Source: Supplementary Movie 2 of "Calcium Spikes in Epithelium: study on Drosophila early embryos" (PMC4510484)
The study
The authors film cytosolic calcium in the outer epithelial layer of living Drosophila embryos around gastrulation, using an injected dye or a genetic sensor, and test chemical and physical treatments.

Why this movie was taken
It belongs to the experiments in which the calcium chelator EDTA, or water as a control, is injected into the space between the embryo and its envelope at the end of cellularization, with imaging shortly afterwards. The file shows one embryo in a single panel. It is probably the embryo given a high dose of EDTA (100 mM in the matching figure), but no label says so and a control is not excluded; the text also cites this movie number once for calcium chloride injections. Green is most likely calcium green dextran, which is brighter when calcium rises. Spinning disc confocal, focused a few µm below the apical surface. The printed clock runs from 0 to 98 min over 50 frames, about 2 min apart. No scale bar is visible.

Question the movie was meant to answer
How do the cells, the tissue and the calcium signal behave over this period in an embryo treated this way?

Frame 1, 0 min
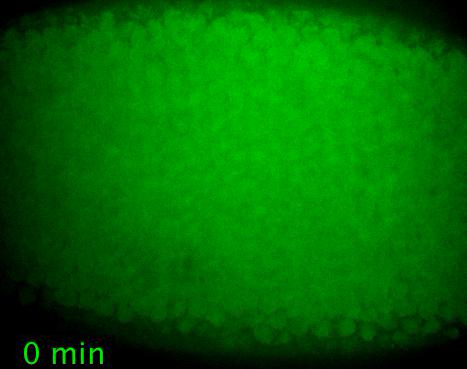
The outer layer of this embryo is a single epithelial sheet around the yolk, made when membrane grew down between the nuclei of the syncytial blastoderm. E-cadherin clusters at adherens junctions near the apical surface hold its cells together, and each cadherin needs calcium bound between its extracellular domains to stay stiff and adhesive. Gastrulation depends on those junctions, because they pass actomyosin pull from cell to cell as the tissue folds and extends. Cytosolic calcium is a separate pool, kept low by pumps and raised by release from the ER or entry across the membrane. EDTA stays outside cells, so chelating the perivitelline fluid tests both adhesion and whether calcium signals need an outside supply.

Along both long edges, cells appear as separate rounded bodies with dark gaps. The optical section grazes the curved flank there, so it probably cuts the domed cell tips above their junctions; weaker adhesion is possible, but these gaps alone do not show it. Over the face, the cells blur into a mottled continuum with few clear borders, and no nuclei stand out. The dye signal is broad, with no single cell flashing; its brighter middle probably reflects dye loading and embryo curvature as much as calcium.

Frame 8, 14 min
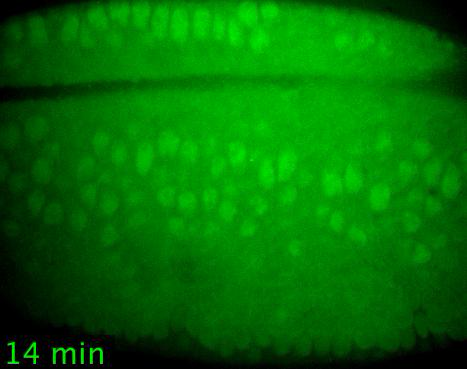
The epithelium is folding inward along a long, nearly straight cleft, most likely the ventral furrow: in wild-type embryos, presumptive mesoderm cells constrict their apices by myosin pulses, and junctions pool that pull into one crease. The margin nearest the future furrow smoothed first, a shallow trough showed at 12 min, and by 14 min it was a sharp groove, with slight rolling of the embryo probably bringing it further into view. A furrow this straight implies junctions that transmit force.

On both sides of the groove, beyond a smooth band, bright ovals stand out, at most one per cell. The first were faint at 4 to 6 min; they then sharpened, enlarged and multiplied, and persisted from frame to frame. These are most likely nuclei rising into the focal plane and holding more dye than the cytoplasm, rather than cells with raised calcium, because the brightening is slow, is shared by whole rows and does not decay. Several lengthen toward the furrow, as expected if the flanking ectoderm is being stretched; in other wild-type embryos the invaginating mesoderm deforms the germ-band ectoderm in just this direction (PMC11081494).

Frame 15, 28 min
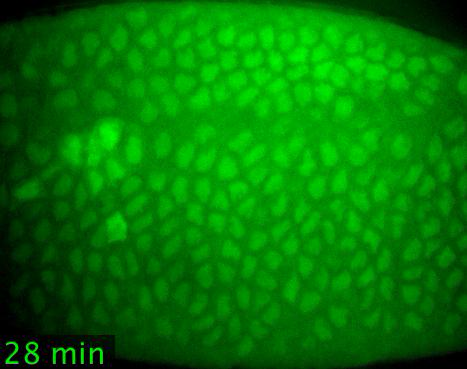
The ventral furrow has sealed: its walls met between 16 and 20 min, the last slit persisted toward one end, and by 24 min no opening remained. In wild-type embryos this takes the mesoderm inside and joins the flanking cells at the midline. Completing it implies the junctions still hold, so any EDTA here has not abolished adhesion.

The sheet is already extending. From about 18 min its cells on both sides close in on the midline while streaming along the axis, slowest near one end and about twice as fast toward the other. By 24 to 28 min the middle of the sheet moves about one nuclear spacing every two minutes inside a nearly fixed outline, as germ-band extension would produce. Nuclei, bright with dye, now stand out across nearly the whole sheet.

Clear calcium transients start now. One sharp-edged polygonal cell, larger than any nucleus, flared at 26 min, and it or a close neighbour is still bright but fading at 28 min, when a patch of several cells near the closed midline lights up. Such speed and locality suggest calcium rises. ER release or entry across the membrane could supply them, perhaps shared through gap junctions, and local stress is possible.

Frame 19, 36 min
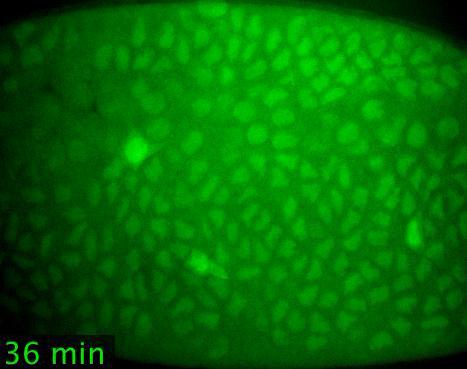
Germ-band extension is now carrying the whole epithelium along the embryo's long axis, and single cells raise calcium independently within it. Nuclei in the middle of the sheet advance by most of a nuclear spacing every two minutes, faster toward one end than the other, so the tissue is lengthening and not just sliding; the outline barely moves.

The multicellular patch by the midline collapsed within two minutes, leaving one very bright cell. Another flared farther out at 32 min and one nearer the midline at 34 min, each gone by the next frame; two more distant cells are bright now. Such isolated, scattered events argue against a spreading wave and point to a source within each cell, though ER release and entry across that cell's own membrane would look alike. What is probably the same midline cell stays bright from 30 to 36 min while drifting with the tissue and changing from angular to rounded. At this sampling that could be sustained calcium, repeated spikes, or early damage.

Larger, rounder nuclei now occupy the closed midline, while near one end the nuclei blur into pale, swollen bodies. Wild-type cells round up and disperse nuclear dye on entering mitosis, but defocus could also explain this; no division is visible.

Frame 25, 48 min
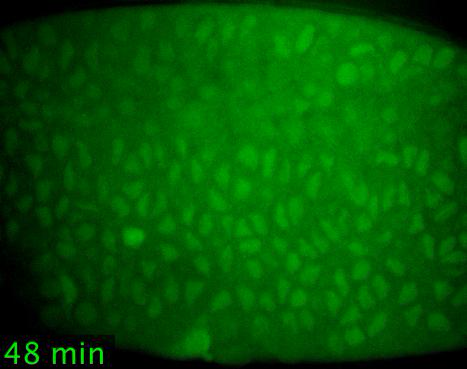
Germ-band extension is coming to a halt: the streaming along the axis falls from about two thirds of a nuclear spacing every two minutes at 40 min to a small fraction by 44 to 46 min, and the difference in speed along the sheet disappears by about 40 min. A small sideways shift, in the same direction on both sides of the midline, remains and is probably rolling.

Two kinds of calcium event are now separable. Several scattered cells flare and are gone by the next frame, including a strong one by the far margin at 44 min, while a few decay slowly. At 40 min a cell far from the midline lights up with weaker neighbours on both sides; by 42 min only the central cell is bright, and it fades gradually through 48 min. The earlier midline patch collapsed the same way, so a source cell may briefly share calcium or messenger through gap junctions, then clear it slowly, perhaps because it is stressed. The long-lived midline cell fades out by 48 min, after a narrow neighbour joins it at 42 min.

Nuclei along the midline progressively blur, spreading from one end. Mitotic entry would do this, as in wild-type ventral domains, but a bulging or sinking midline is equally possible; I see no clear division. A pale bulge now interrupts one margin, either a rounding cell or displaced tissue.

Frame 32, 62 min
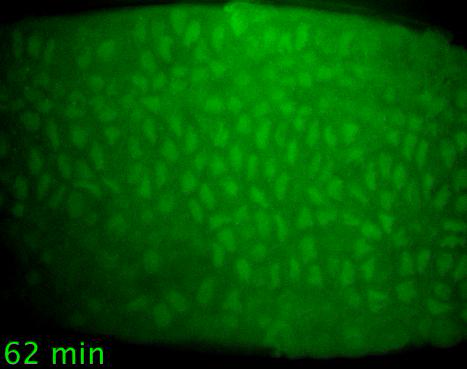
The ventral epithelium probably passes through a round of division in patches. Nuclei return across the blurred midline zone, from the outer parts by 50 min to most of its centre by 60 min, and many are smaller and more closely packed than before. Dye dispersing at nuclear breakdown and then re-entering small daughter nuclei would explain this; in other wild-type embryos the mesectoderm divides once after its two sides meet, before the flanking ectoderm does (PMC12951602). From 56 min a second patch, lateral to the midline, loses its sharp nuclei, leaving a few pale ovals by 62 min. This strengthens the mitotic reading over a simple bulge or sinking, though I see no spindle or cleavage and tissue depth still matters.

Calcium activity pauses: the last bright cell fades by 52 min and none flares from 54 to 58 min. At 60 to 62 min a body at one margin brightens moderately, most likely a cell starting to raise its calcium. Axial streaming has stopped, so extension is over for this region.

Part of that same margin becomes scalloped from 56 min, and near the bulge at the other margin small round fragments appear at 50 to 52 min. These may be rounding cells, blebs or slight local loosening, but the sheet remains continuous.

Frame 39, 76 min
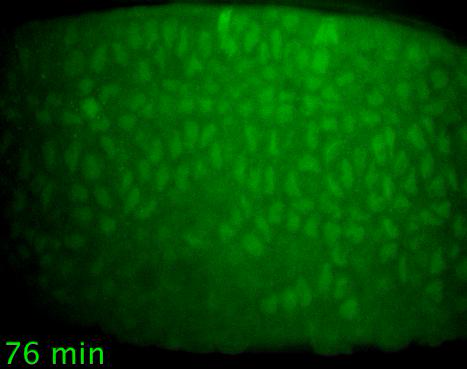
Calcium activity picks up again, locally and without a travelling wave. The marginal cell that began brightening at 60 min is strongly bright at 64 min. One lateral cell flares at 66 min and is gone by 68 min, when a second cell at the same margin as the first is the brighter of the two. It dims sharply by 70 min but stays visible as a wedge through 76 min, while the first cell fades and brightens again, so the same cell can probably fire repeatedly.

By 72 min about five neighbouring midline cells are bright together; one dominates at 74 min and is fading at 76 min. This repeats the earlier pattern, consistent with brief sharing through gap junctions or a common local strain, followed by slow clearance in one cell.

Nuclei blur across more of the lateral sheet, leaving a small island of sharp ones. A spreading mitotic domain would explain this, but so would curvature or sinking. Midline nuclei now form orderly rows, and despite a scalloped far margin the epithelium remains continuous, so adhesion is still largely intact.

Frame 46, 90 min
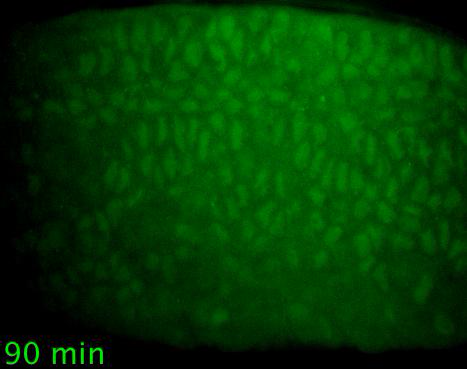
The lateral epithelium probably finishes its division round region by region. Small, closely packed nuclei now fill much of the blurred lateral zone nearer one end, and faint ones return across its centre, while the last large, sharp nuclei nearer the margin dwindle to a few by 90 min. Loss moving outward with small nuclei returning behind it fits successive mitotic domains better than simple sinking, though no division figure is resolved. A further patch now follows: in the ectoderm just beside the midline rows, near one end, nuclei look large, round and pale at 80 to 82 min and have largely blurred by 86 to 90 min.

Calcium events become sparse. The bright midline cell is almost gone by 78 min, and the marginal wedge dims gradually. At 78 min a narrow, curved streak appears within the blurred zone, perhaps a thin, squeezed cell, and is gone by 80 min, when one lateral cell flares; that cell is no longer bright by 82 min. No strong flare is evident from 84 to 90 min. Overall dimming may be bleaching rather than falling calcium.

The far margin smooths along part of its length but keeps some notches, without progressive detachment. The midline nuclei hold straight rows, as expected if the mesectoderm keeps the tensed boundary it forms after dividing in other embryos (PMC12951602).

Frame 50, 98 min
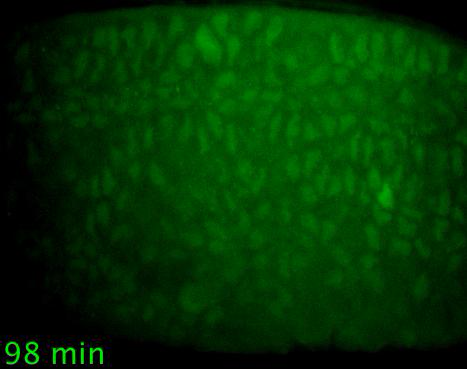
Cells in this embryo can still generate local calcium rises at the end of the recording. One cell in the lateral ectoderm, unremarkable at 94 min, flares at 96 min and is still bright, slightly dimmer and more angular, at 98 min, while its neighbours stay at baseline. The rise is confined to one cell, but the dye cannot say whether the calcium came from the ER or across that cell's own membrane. If this were an EDTA embryo, outside calcium would not be strictly required; a control embryo or incomplete chelation would fit equally well.

A larger body near the opposite margin behaves differently, brightening and broadening gradually from 94 to 98 min. It may be a cell rounding up or coming into focus as much as one raising calcium.

Small nuclei keep filling the formerly blurred lateral zone, supporting regional recovery after division, while the patch beside the midline is still short of sharp nuclei; mitosis itself remains unresolved. The far lateral margin keeps small notches, which may be rounding cells, slight local loosening or surface folding. The epithelium nevertheless remains continuous, with no general loss of adhesion by 98 min.

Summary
The epithelium of this early embryo folds, seals and extends by passing actomyosin force through cadherin junctions, while each cell controls cytosolic calcium with pumps, ER release and membrane entry. The ventral furrow forms by 14 min and closes by 24 min. Dye-rich nuclei first show at 4 to 6 min and stand out across the sheet by 22 to 24 min. From about 18 min cells converge on the midline and stream along the axis, about one nuclear spacing every two minutes at 24 to 30 min, slowing from about 40 min and stopping by about 48 min: germ-band extension. Nuclear dye blurs around the midline between 36 and 48 min, and packed, smaller nuclei return by 60 min. A lateral region repeats this from 56 min and is still recovering at 98 min, and a patch beside the midline blurs from about 84 min. Successive mitotic domains probably explain all three, though I resolved no division figure.

Calcium rises are local: single cells or small groups flare from 26 to 48 min, pause from about 54 to 58 min, resume with a marginal cell at 60 to 64 min, continue to 80 min, and reappear in one cell at 96 to 98 min. No wave crosses the tissue. Overall dimming is probably bleaching, but lower calcium is not excluded.

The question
The movie answers this partly. The tissue closes its furrow (14 to 24 min), extends and remains continuous to 98 min, with only small irregularities at its margins, so adhesion is not generally lost. A labelled EDTA embryo in the same study breaks up into rounded, separated cells by about 35 to 50 min on its own clock, while its control stays smooth. This embryo behaves like that control, so it is more likely untreated, water-injected or weakly chelated than an effective high-dose EDTA case. Its brief or sustained calcium rises (28, 48, 76 and 98 min) therefore say little about whether outside calcium is needed, and their source, ER or entry, is not reported. An unlabelled whole embryo in the study that develops for about 30 h shows similar single-cell and patch flares, so they need not be a treatment effect. Treatment is unlabelled here, there is no paired control or pre-injection frame, free calcium outside is unmeasured, and spikes shorter than two minutes are missed.

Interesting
Groups of neighbours flare together, then one cell outlasts the rest (28 to 30, 40 to 48 and 72 to 76 min). A source cell may briefly share calcium or IP3 through gap junctions. The pattern is fairly clear, the mechanism a guess. Imaging every second with innexin loss or local IP3 uncaging would test it.

Some sites may fire repeatedly: one marginal cell brightens, dims and brightens again (60 to 76 min), and in the unlabelled whole embryo a patch lights up twice about 10 min apart in nearly the same place. A local strain or a cell with a low release threshold could do this. Confidence is low, because cells move and sampling is coarse. Tracking a genetic calcium sensor with a membrane marker, and adding a myosin inhibitor, would test it.

One midline cell stays bright from about 30 to 46 min, rounding as it drifts, while nuclei around it swell and blur. It may be damaged, entering division or about to be extruded. Its persistence is fairly clear, its fate unknown. Membrane, histone and caspase reporters with z-stacks would distinguish these, and string (Cdc25) mutants, which skip these divisions, would show whether mitotic entry matters.

